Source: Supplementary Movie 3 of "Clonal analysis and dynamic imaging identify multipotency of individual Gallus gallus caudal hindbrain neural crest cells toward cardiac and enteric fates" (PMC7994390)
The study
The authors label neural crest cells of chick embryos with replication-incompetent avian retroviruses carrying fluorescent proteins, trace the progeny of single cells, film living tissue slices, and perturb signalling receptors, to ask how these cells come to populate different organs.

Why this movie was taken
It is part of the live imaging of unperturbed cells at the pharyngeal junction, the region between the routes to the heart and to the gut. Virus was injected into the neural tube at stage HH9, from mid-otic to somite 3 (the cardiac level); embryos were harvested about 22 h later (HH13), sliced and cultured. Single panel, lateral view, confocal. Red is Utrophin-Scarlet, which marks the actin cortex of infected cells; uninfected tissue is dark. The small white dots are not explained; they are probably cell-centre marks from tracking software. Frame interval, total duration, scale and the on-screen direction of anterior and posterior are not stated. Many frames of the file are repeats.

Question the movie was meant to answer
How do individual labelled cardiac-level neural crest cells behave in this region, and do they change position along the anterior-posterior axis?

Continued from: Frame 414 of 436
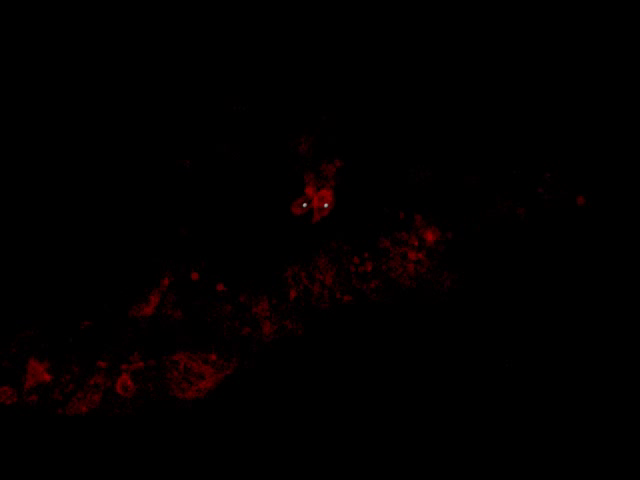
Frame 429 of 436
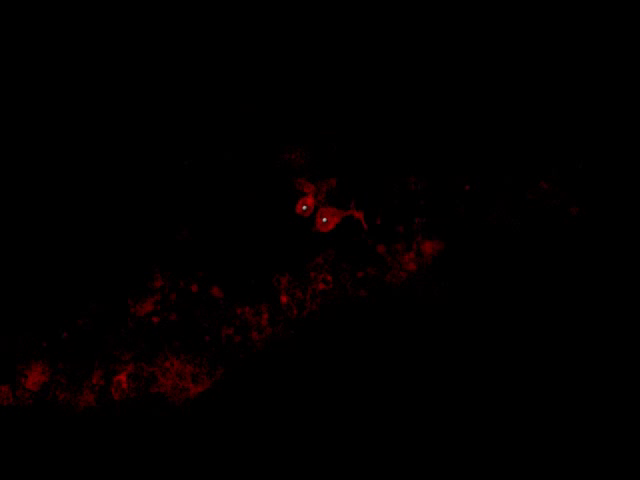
The two touching crest cells separate, and the brighter one repolarises away from the contact. The actin seam between them disappears and a dark gap opens as both bodies round up with hollow cortical outlines. A short prong and a detached-looking actin patch then appear on the brighter cell's far side, and next show as one continuous process, about a body length long, with a forked tip bending toward the arc. Its rear spike is drawn in. This fits contact inhibition of locomotion, known in frog and fish neural crest (PMC5536867), but chick cranial crest is reported to sacrifice that response and instead search with and select among protrusions (PMC11743681). One separation cannot decide between them, and sister cells parting would look similar.

The brighter body mostly moves with the tissue; the dimmer cell again resists that slide by up to half a cell length, helping to open the gap. The branched front I assigned to the brighter cell now joins the dimmer one, so at least part of it probably belonged there.

Along the arc, some rings sharpen while the large lacy cell blurs, probably through focus. Anterior-posterior change remains unproven.

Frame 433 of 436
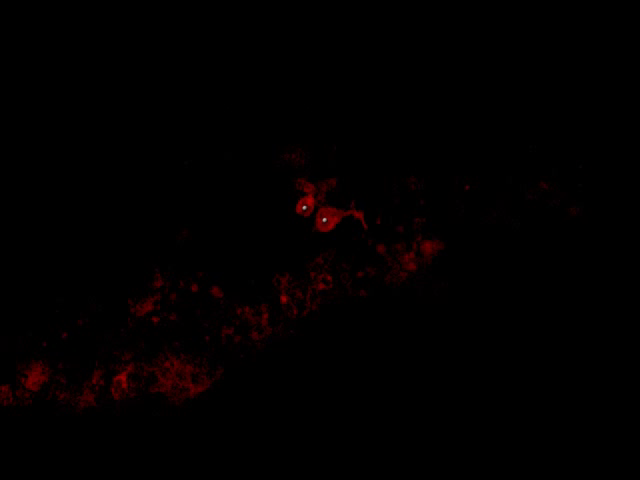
The crest cells did not visibly change over this interval. The two marked cells keep their hollow cortical actin outlines, the gap between them and the brighter cell's forked process, and the labelled cells along the arc hold the same shapes and positions. Because even the shared tissue slide has stopped and the file contains many repeated frames, this is probably the same time point shown again. It therefore does not show that the cells paused, that their separation is lasting, or that the new process is stable, and contact inhibition and sister cells parting both remain possible. The faint differences in actin texture are no larger than image noise.

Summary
Cardiac-level neural crest cells crawl by assembling cortical actin at protrusions and, as known elsewhere, by RhoA- and myosin-driven contraction of the rear (PMC11743681). Times are frame numbers because no interval is given; the file holds 58 distinct time points, each repeated seven or eight times. Tissue or slice movement dominates, but the tracked cell gains ground in small steps. From frame 1 to 189 it pointed processes toward the central cluster and outran labelled cells by about one to two compact cell diameters, part of which is its mark shifting within the cell. Around 257 it grew a competing process at the opposite end; by 317 it had drawn in the old end and gained about a cell length, the clearest crawling sequence. It paused near 332, then from 347 to 369 built fronts turning away from the cluster. From 384 two marks were followed; by 414 two distinct bodies touched, and by 429 they had separated, one with a forked process toward the arc. Frame 433 repeats that state. Overall, the cells behaved as exploratory, often repolarising migrants whose progress is stepwise.

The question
The movie answers the question in large part. Individual cells extend, retract and repolarise (257–317), touch, and part with different polarities (414–429). The tracked cell also changes position among its neighbours: between frames 1 and 317 it moves about three to four compact cell diameters relative to labelled cells on both sides. It goes from roughly one third to two thirds of the way between them, while their own spacing changes by little more than a tenth. Tissue stretching alone therefore cannot explain it. Two limits remain: the cell is faint around 189–212, so its identity there rests on the tracking, and the labelled group behind it fragments after 257. The movie's description calls this migration along the anterior-posterior axis, but the axis is not marked, so the film alone cannot say whether the shift is anterior or posterior. In the replicate with labelled nuclei, marked cells also move by very different amounts. The second mark could mean division, but no furrow is visible, and marks also appear partway through the replicate.

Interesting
First, the two marked cells separate and one extends away from the contact (414–429). This could be contact inhibition of locomotion, daughters parting with different headings, or independent searching. Chick cranial crest is reported to sacrifice contact inhibition in favour of refining protrusions (PMC11743681). Confidence is high for separation, low for cause. A nuclear label with fast three-dimensional imaging would reveal division; blocking N-cadherin or Wnt/PCP signalling would test contact inhibition.

Second, the tracked cell makes opposing processes before one end retracts (257–317). Cells here may reverse by competition between fronts, in line with the search-and-select behaviour reported for chick cranial crest, which would let them sample guidance cues. Confidence is moderate, because focus changes mimic retraction. Rac and RhoA biosensors, with local cue beads, could test this.

Third, small blobs appear beside several cells (61, 317, 347). They could be migratory blebs, shed tail remnants or dying cells. Confidence is low. Membrane and myosin reporters, caspase staining and comparison with unsliced embryos would distinguish these from culture damage.

